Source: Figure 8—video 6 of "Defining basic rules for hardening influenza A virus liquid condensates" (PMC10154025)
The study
The authors alter temperature, component concentration or interaction strength in influenza A-infected cells and test how this affects viral inclusions, cytosolic condensates containing viral ribonucleoproteins (vRNPs) and the host protein Rab11a.

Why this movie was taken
It belongs to a coarsening assay, which follows inclusions that touch and tracks their shape over time. The cell is a live human A549 cell stably expressing dominant-negative Rab11a (GFP-Rab11a-DN), transfected with mCherry-NP and infected with PR8 virus. At about 12 h post-infection it received 5 µM nucleozin, a drug known to make the viral nucleoprotein NP oligomerise, for 10 min before imaging. Single merged panel: red is mCherry-NP, a proxy for vRNPs; green is most likely GFP-Rab11a-DN (the legend of the separate green channel says paGFP-NP, so this is unsure). A red box marks a region; its purpose is not explained. One frame per second; printed clock 00:00:00 to 00:01:59 (about 2 min). Scale bar 10 µm.

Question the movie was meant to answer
How does NP-labelled material behave over time in this cell, and what happens to its shape if pieces come into contact?

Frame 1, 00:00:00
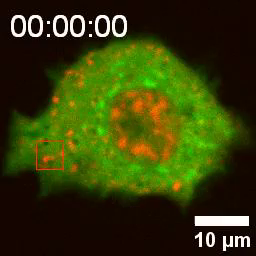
This infected A549 cell makes influenza genome segments in its nucleus, where NP coats the viral RNA to form vRNPs that are then exported. From other work, active Rab11a binds vRNPs through the viral polymerase and gathers them, near ER exit sites, into liquid-like inclusions that fuse and round up, probably helping the eight segments meet. Dominant-negative Rab11a should block that step, leaving vRNPs dispersed. Nucleozin bridges NP molecules directly, so the test is whether it can build NP assemblies without working Rab11a, and whether these relax like a liquid or hold their shape like a solid when they touch.

After 10 min of drug, NP is already clustered in both compartments. The nucleus holds coarse NP clumps around an NP-poor area, probably a nucleolus, while the cytoplasm carries scattered puncta of up to about 1 µm, many near the cell edge. Some look irregular or joined, including the elongated one in the box, hinting at incomplete rounding. The GFP signal, if it is Rab11a-DN, is mostly diffuse with brighter patches around the nucleus that largely lack NP, as expected if the mutant does not recruit vRNPs. One frame cannot show whether the drug made these clusters, nor their material state.

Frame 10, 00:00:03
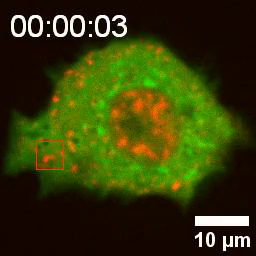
The NP assemblies hold their places and shapes over these three seconds, with no clear contact, fusion or splitting. The irregular assembly in the box keeps its brighter lobe and side extension, and the neighbouring clusters toward the nucleus stay close together without merging. Relaxation time scales with size and with viscosity over surface tension, so a fluid droplet about 1 µm across could round up within seconds. The persistent elongated shape therefore leans toward slow, stiff material, but the interval is too short to decide, and separate puncta lying closer than the microscope can resolve would look the same.

The cytoplasmic puncta mostly stay put, with small shifts near the cell edge, so rapid long-range transport is not evident. They may be too large to diffuse far, or caught in the cytoskeleton. The nuclear NP clumps also keep their arrangement; their crisper outlines reflect image compression rather than new condensation.

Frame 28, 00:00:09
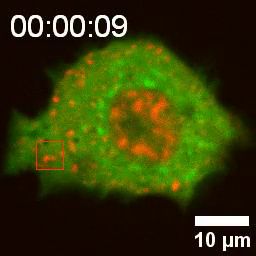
The NP assemblies remain arrested over these six seconds: the larger cytoplasmic puncta stay within roughly their own diameter, and I see no convincing contact, fusion or splitting. In the box, NP keeps its brighter lobe and a dimmer side lobe about 1.3 µm away, the dimmer one flickering in brightness from second to second without drawing in. Nine seconds without relaxation modestly strengthens the case for stiff material, as expected if nucleozin cross-links NP, although tethered neighbours that never truly touched would behave the same way.

The GFP structures beside the nucleus also hold their arrangement. If GFP marks Rab11a-DN, these are probably membranes that stay in place over seconds, perhaps around the trans-Golgi network, where this mutant accumulates in other work (PMC6456594). They therefore give no sign that the cytoplasm flows freely around stationary NP, and the stillness of NP alone cannot be taken as stiffness, since much of this part of the cell is quiet. The smallest NP puncta at the cell edge come and go, probably through focus and noise rather than assembly.

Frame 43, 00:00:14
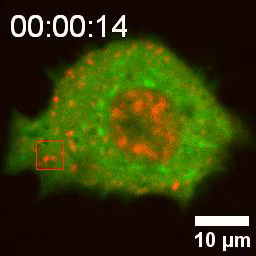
The large NP assemblies remain arrested, and the boxed one keeps its bright lobe and dimmer side lobe, about 1.4 µm apart and unrelaxed for 14 seconds. The only candidate rearrangement is among small NP assemblies at the cell margin, on the boxed side but closer to the top of the cell. Their NP first looks like a continuous band running inward from the edge; at about clock 00:00:13 it resolves into a compact punctum at the edge and separate puncta further in.

If real, this is neighbours drifting apart without having merged, probably because small assemblies are still jostled by cytoskeleton or membrane movement. Liquid droplets in true contact would be expected to coalesce rather than separate, so the band was more likely closely spaced puncta blurred together; focus and compression could produce the same change. It is therefore not good evidence of fission, nor a clean test of fusion. The nuclear NP clumps keep their arrangement around the NP-poor area.

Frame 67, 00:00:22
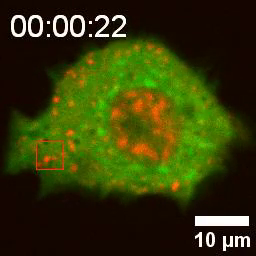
The NP assemblies remain arrested for another eight seconds, with no convincing contact, fusion or splitting. In the box, NP still forms a bright lobe with a side extension, now unrelaxed for 22 seconds, while the neighbouring clusters toward the nucleus stay distinct. This adds to the case for stiff, probably cross-linked NP, although tethered neighbours are still not excluded.

The smaller NP puncta along the top of the cell shift by only a few tenths of a micrometre while keeping their order along the edge. Such short excursions suggest jostling in a crowded or cytoskeleton-bound cortex rather than motor-driven transport, leaving few chances for collisions. At the margin on the boxed side, the punctum that had looked compact is broad and patchy again by clock 00:00:22, which weakens the earlier suggestion of neighbours drifting apart and favours focus or noise. The nuclear NP clumps also keep their arrangement.

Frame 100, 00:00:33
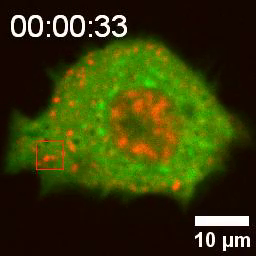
The NP assemblies stay arrested for another 11 seconds, with no convincing contact, fusion or splitting. The boxed NP keeps its bright lobe and dimmer side lobe still about 1.4 µm apart, unrelaxed for 33 seconds. The side lobe looks beaded at the end, which fits small assemblies stuck or tethered in a row, though it has flickered throughout. A second irregular assembly, between the box and the nucleus, also stays more than twice as long as wide beside its compact neighbour, so failure to round is not peculiar to the box. Slow, cross-linked NP remains the likeliest reading, but unresolved neighbours could also give these shapes.

At the upper margin on the boxed side, a bright punctum and a dimmer one toward the edge stay about 1.3 µm apart, joined by faint NP whose strength flickers, while others nearby shift by up to about half a micrometre. This suggests local confinement more than resistance to fusion, since contact is unproven. The patch farther along that margin fills in and clears again from about clock 00:00:32, and its reversals still favour focus or small movements over lasting remodelling. The nuclear NP pattern is unchanged.

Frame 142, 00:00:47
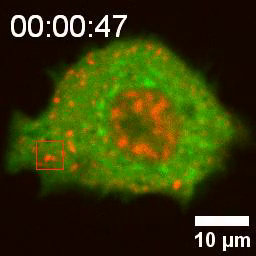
The boxed NP begins to change: its two lobes, about 1.4 µm apart until clock 00:00:33, draw together from about 00:00:35 and lie about 1.15 µm apart at 00:00:47. The dimmer lobe also gains NP signal while the brighter one holds steady, so it is probably moving toward focus, taking up NP, or both. The assembly stays about twice as long as wide, so this is approach, perhaps contact, without rounding. The two pieces come together slowly, as expected if they are tethered or nudged rather than pulled into one by surface tension.

At the upper margin on the boxed side, the bright punctum and its dim neighbour stay about 1.3 µm apart. The faint NP bridging them looks stronger for much of this interval, but it has flickered this way since the start, so it is not a new contact. The irregular assembly between the box and the nucleus has not rounded. One observation could point the other way: the large assembly at the lower margin is rounder from about 00:00:45. Lasting rounding would suggest residual fluidity, but reorientation or focus could explain it. The nuclear NP pattern is unchanged.

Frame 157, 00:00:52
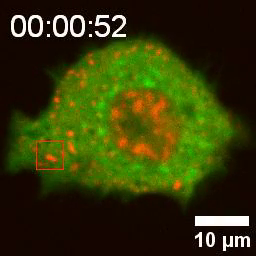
The boxed NP pieces continue to close: their centres are about 1.0 µm apart at clock 00:00:52, so they now overlap in the image and are probably in contact. As they close, the axis tilts by about 25°, so that the dimmer end points obliquely toward the lower margin, yet the body stays almost twice as long as wide. Turning together without rounding fits pieces that stick and move as one, probably NP cross-linked by nucleozin, nudged by the cytoplasm. Tethered neighbours shifting relative to each other could look the same.

The pair at the upper margin shows a clearer dip in NP between its lobes at 00:00:52, but the lobes remain about 1.3 µm apart as before. This is flicker in the faint bridge rather than a separation, so the pair still says little about stiffness. The large assembly at the lower margin is slightly more elongated again at the end, so its rounding is not clearly lasting. The nuclear NP pattern is unchanged.

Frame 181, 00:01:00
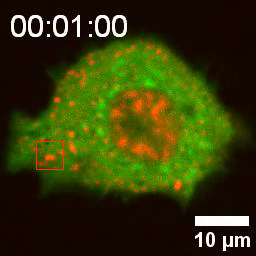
The boxed NP turns back without relaxing. Its axis swings from pointing obliquely toward the lower margin to lying nearly parallel with it over about four seconds, while the two lobes keep nearly the same spacing, about 1.0 µm falling to 0.9 µm by clock 00:01:00. Lobes that tilt and return together are probably mechanically linked, and the surrounding cytoplasm is probably rocking them. The dimmer lobe is now almost as bright in NP as its partner, so what began as a lobe with a thin extension is a short bar still nearly twice as long as wide. Pieces joining end to end into a bar rather than a sphere fits NP cross-linked by nucleozin, although two small assemblies on a shared tether could rock the same way.

The pair at the upper margin flickers between bridged and separate, with its lobes still 1.2 to 1.3 µm apart for most of the interval, so contact remains unproven. The nuclear NP clumps keep their arrangement, and the large assembly at the lower margin stays slightly elongated.

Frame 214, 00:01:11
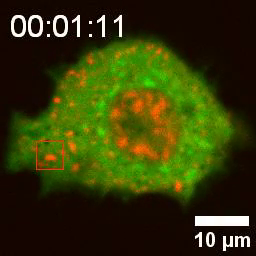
The NP pair at the upper margin now genuinely closes: its lobes draw together from about 1.2 µm to 1.0 µm apart, and from about clock 00:01:06 the dip between them is gone, leaving one bent, elongated body at 00:01:11. If they are now in contact, their failure to round would fit nucleozin-linked NP sticking together without flowing. A few seconds is short, however, and neighbours lying closer than the microscope resolves would look the same.

The boxed NP has stopped closing. Its two lobes stay about 0.9 µm apart and are now equally bright, forming a flat, slightly arched bar about 1.8 times as long as wide, and its axis shifts less than in the last interval. A fluid body this size should keep rounding, so a halt at a bar shape is stronger evidence for stiff NP than the slow approach was. The elongated assembly between it and the nucleus and the one at the lower margin also fail to round. Several assemblies in different surroundings therefore keep non-spherical shapes, which makes a general property of the NP material more likely than a local constraint. The nuclear NP pattern is unchanged.

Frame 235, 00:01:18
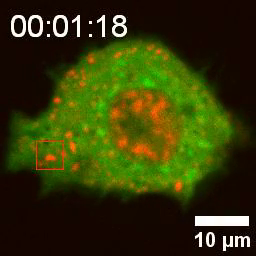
The NP pair at the upper margin keeps closing, its lobes now about 0.87 µm apart with no dip between them at clock 00:01:18. Its NP makes a more compact body, brightest toward the cell interior, but still longer than wide in most seconds. Slow coalescence could do this, but so could one lobe swinging behind the other, since the dim arc that reached the edge shortens within a few seconds around 00:01:13. If the lobes are truly in contact, about 12 seconds without full rounding fits nucleozin-linked NP that adheres but barely flows, without excluding a viscous liquid.

Farther along that margin, the arched NP band again resolves into separate puncta, which supports the earlier view that it is a crowd of small neighbours rather than one body splitting. The boxed NP stays a bar of two nearly equal lobes about 0.9 µm apart, still about 1.7 times as long as wide, and the elongated assemblies near it and at the lower margin persist. The nuclear NP pattern is unchanged.

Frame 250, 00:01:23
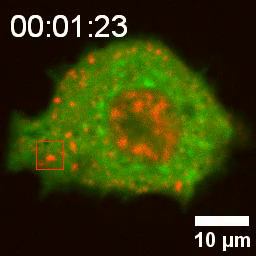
The NP assemblies stay arrested for another five seconds, and the pair at the upper margin does not go on to round up. Its lobes remain about 0.85 µm apart, and its NP is still an elongated body at clock 00:01:23, about 1.5 times as long as wide and brightest toward the cell interior. About 17 seconds of overlap without a sphere fits adhesive, barely flowing NP, provided the lobes truly touch.

The boxed NP shortens slightly, from about 0.9 to 0.8 µm between its lobes and from about 1.7 to 1.5 times as long as wide. This could be a little residual compaction, or the bar tipping out of the focal plane. It remains a bar after 83 seconds, as do the elongated assemblies near it and at the lower margin. The row of NP puncta near the top of the cell keeps its order and positions, with brightness changes no larger than the usual flicker, so there is no sign of dissolution, as expected of drug-linked NP. The nuclear NP pattern is unchanged.

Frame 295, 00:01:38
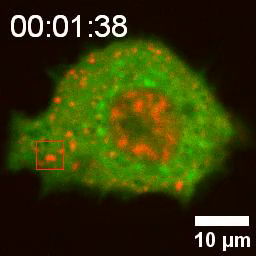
The NP assemblies stay largely arrested for another 15 seconds, and the boxed one is still a flat, slightly arched bar, its lobes 0.85 to 0.9 µm apart and its length about 1.6 times its width. It no longer shortens and its long axis barely turns, so the two pieces have now sat joined for more than half a minute without flowing into a sphere. A small NP punctum, faintly visible earlier, brightens at the side of the box facing the nucleus from about clock 00:01:30, close to the neighbouring elongated assembly, and has dimmed again somewhat by 00:01:38. It probably moved in and out of focus; it does not join the boxed NP, so it offers no fusion test. The neighbouring assembly itself swings by about 20° and looks shorter, yet stays oblong.

The pair at the upper margin looks rounder between about 00:01:26 and 00:01:30, but at 00:01:38 it again has a fainter lobe toward the edge. That reversal argues against progressive coalescence and fits lobes that are stuck or confined together, with contact still unproven. Two puncta near the top of the cell likewise blur into a band and then separate, as crowded neighbours would. The nuclear NP pattern is unchanged.

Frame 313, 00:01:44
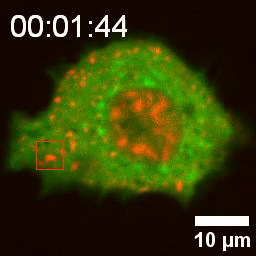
The NP assemblies stay arrested for another six seconds, but two neighbours near the top of the cell offer a new possible contact. They are distinct at clock 00:01:38, about 1.5 µm apart, draw to about 1.2 µm by 00:01:43, and at 00:01:44 form one broad, uneven NP patch with a fainter extension to one side. Local jostling probably brought them together. Their NP has not become one round body, but a second or so is too short to tell slow coalescence from adhesion without flow, and puncta here have blurred together and separated before. Only persistence would make this a useful test.

The pair at the upper margin still has its fainter lobe toward the edge, about 1.1 µm from the brighter one, so its overlap for more than half a minute has not ended in rounding. The boxed NP remains a flat, slightly arched bar, its lobes still about 0.9 µm apart, which continues to fit cross-linked material. The nuclear NP pattern is unchanged.

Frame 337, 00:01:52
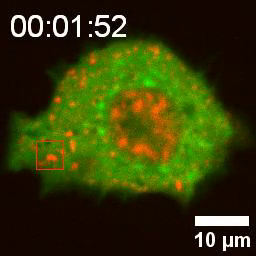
The new contact near the top of the cell persists, making it a useful second fusion test beside the box. Its NP stays in one bent, hook-shaped assembly about 2 µm across from clock 00:01:44 to 00:01:52, shifting from a flat bar to a hook but never contracting toward a sphere. If the neighbours truly touch, eight seconds of adhesion without rounding fits NP cross-linked by nucleozin, whose links would hold pieces together while preventing flow. Eight seconds would not exclude a very viscous liquid, and crowded puncta here have blurred together before.

The pair at the upper margin also stays elongated in most seconds, its outer lobe about 1.1 µm from the brighter one and fluctuating in brightness, probably through small changes in focus or orientation. The boxed NP keeps its bar shape at 112 seconds, with its lobes about 0.9 µm apart and its axis turned by only a few degrees: it moves as a unit rather than relaxing. The nuclear NP pattern is unchanged.

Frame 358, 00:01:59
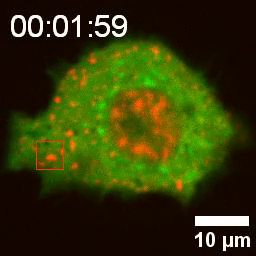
The NP assemblies end the two minutes still largely arrested. The contact near the top of the cell keeps its hook shape to clock 00:01:58, about 14 seconds after the neighbours met, and only in the last second does it look like an oblique body with a faint extension. One second is too brief to count as coalescence; tilting or focus explains it as well. The hook therefore remains modest evidence that touching NP adheres without flowing, with the caution that its parts may be unresolved neighbours.

The boxed NP remains a bar to 119 seconds, about 1.6 times as long as wide with its lobes still about 0.9 µm apart, and the pair at the upper margin keeps a faint outer lobe. The box gives the clearest result: two pieces drew together, joined, and then stopped short of a sphere for about a minute. Together with the other persistent non-spherical shapes, this supports stiff NP, probably cross-linked by nucleozin, in cells where Rab11a should be inactive. Without an untreated cell, this movie cannot show that the drug caused either the clustering or the stiffness. The nuclear NP pattern is unchanged.

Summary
Influenza NP coats viral RNA to form vRNPs, which leave the nucleus. From other work, active Rab11a gathers them into liquid-like inclusions; with dominant-negative Rab11a these do not form and NP is diffuse in the cytoplasm (PMC6456594), while nucleozin bridges NP molecules directly (PMC4939526). Here NP is already clustered in nucleus and cytoplasm at 00:00:00, after 10 min of drug. Over two minutes the cytoplasmic assemblies jostle, most by less than a micrometre, without long-range transport.

The boxed NP begins as a bright lobe with a dimmer one about 1.4 µm away. From about 00:00:35 the lobes draw together, reaching about 0.9 µm by 00:01:00, and become equally bright. They then stay as a bar, 1.8 narrowing to 1.6 times as long as wide, to 00:01:59. A pair at the upper margin closes between about 00:01:00 and 00:01:16 without lasting rounding. Neighbours near the top meet at about 00:01:44 and remain hook-shaped to 00:01:58. Nuclear clumps keep their arrangement. The likeliest reading is stiff, probably cross-linked NP that sticks but barely flows.

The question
The movie answers this largely. NP assemblies persist, move little and keep irregular shapes. In the box, pieces come together over about 25 s and then hold a bar shape for about a minute; the top and upper-margin contacts behave similarly. Companion movies sharpen this. In a DMSO-treated cell without the Rab11a mutant, two inclusions touched and made one nearly round body in about 4 s. In a nucleozin-treated one, a joined pair stayed elongated for about 40 s, as here. Limits remain: the box's second lobe brightened as it approached, so focus contributes, and a very viscous liquid or tethered neighbours are not excluded. A DMSO-treated Rab11a-DN cell showed diffuse cytoplasmic NP without inclusions, so the clustering is probably due to nucleozin, though that is one other cell and this one was not filmed before the drug.

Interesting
1. Nuclear NP clumps keep their pattern around an NP-poor area, probably a nucleolus. They are coarser than the mottled nuclear NP of the DMSO-treated Rab11a-DN cell, so the drug may cross-link NP there too, or chromatin may hold it. The stability is clear, the cause is not. Photobleaching mCherry-NP before and after drug, with nucleolar and chromatin markers, would test this.

2. Many cytoplasmic NP puncta lie near the cell edge although Rab11a should be inactive. vRNPs may reach the cortex by diffusion or another carrier, or residual endogenous Rab11a may suffice. I am moderately sure of the distribution in this one focal plane. Three-dimensional imaging before and during treatment, with Rab11a depletion, would help.

3. The boxed NP tilts by about 25° and returns (about 00:00:48 to 00:00:58) as its pieces join. Cytoskeleton or membranes may push and confine them. I am fairly sure of the movement, unsure of the cause. Faster, higher-resolution imaging with actin, microtubule and ER markers, then actin or microtubule disruption, would test it.

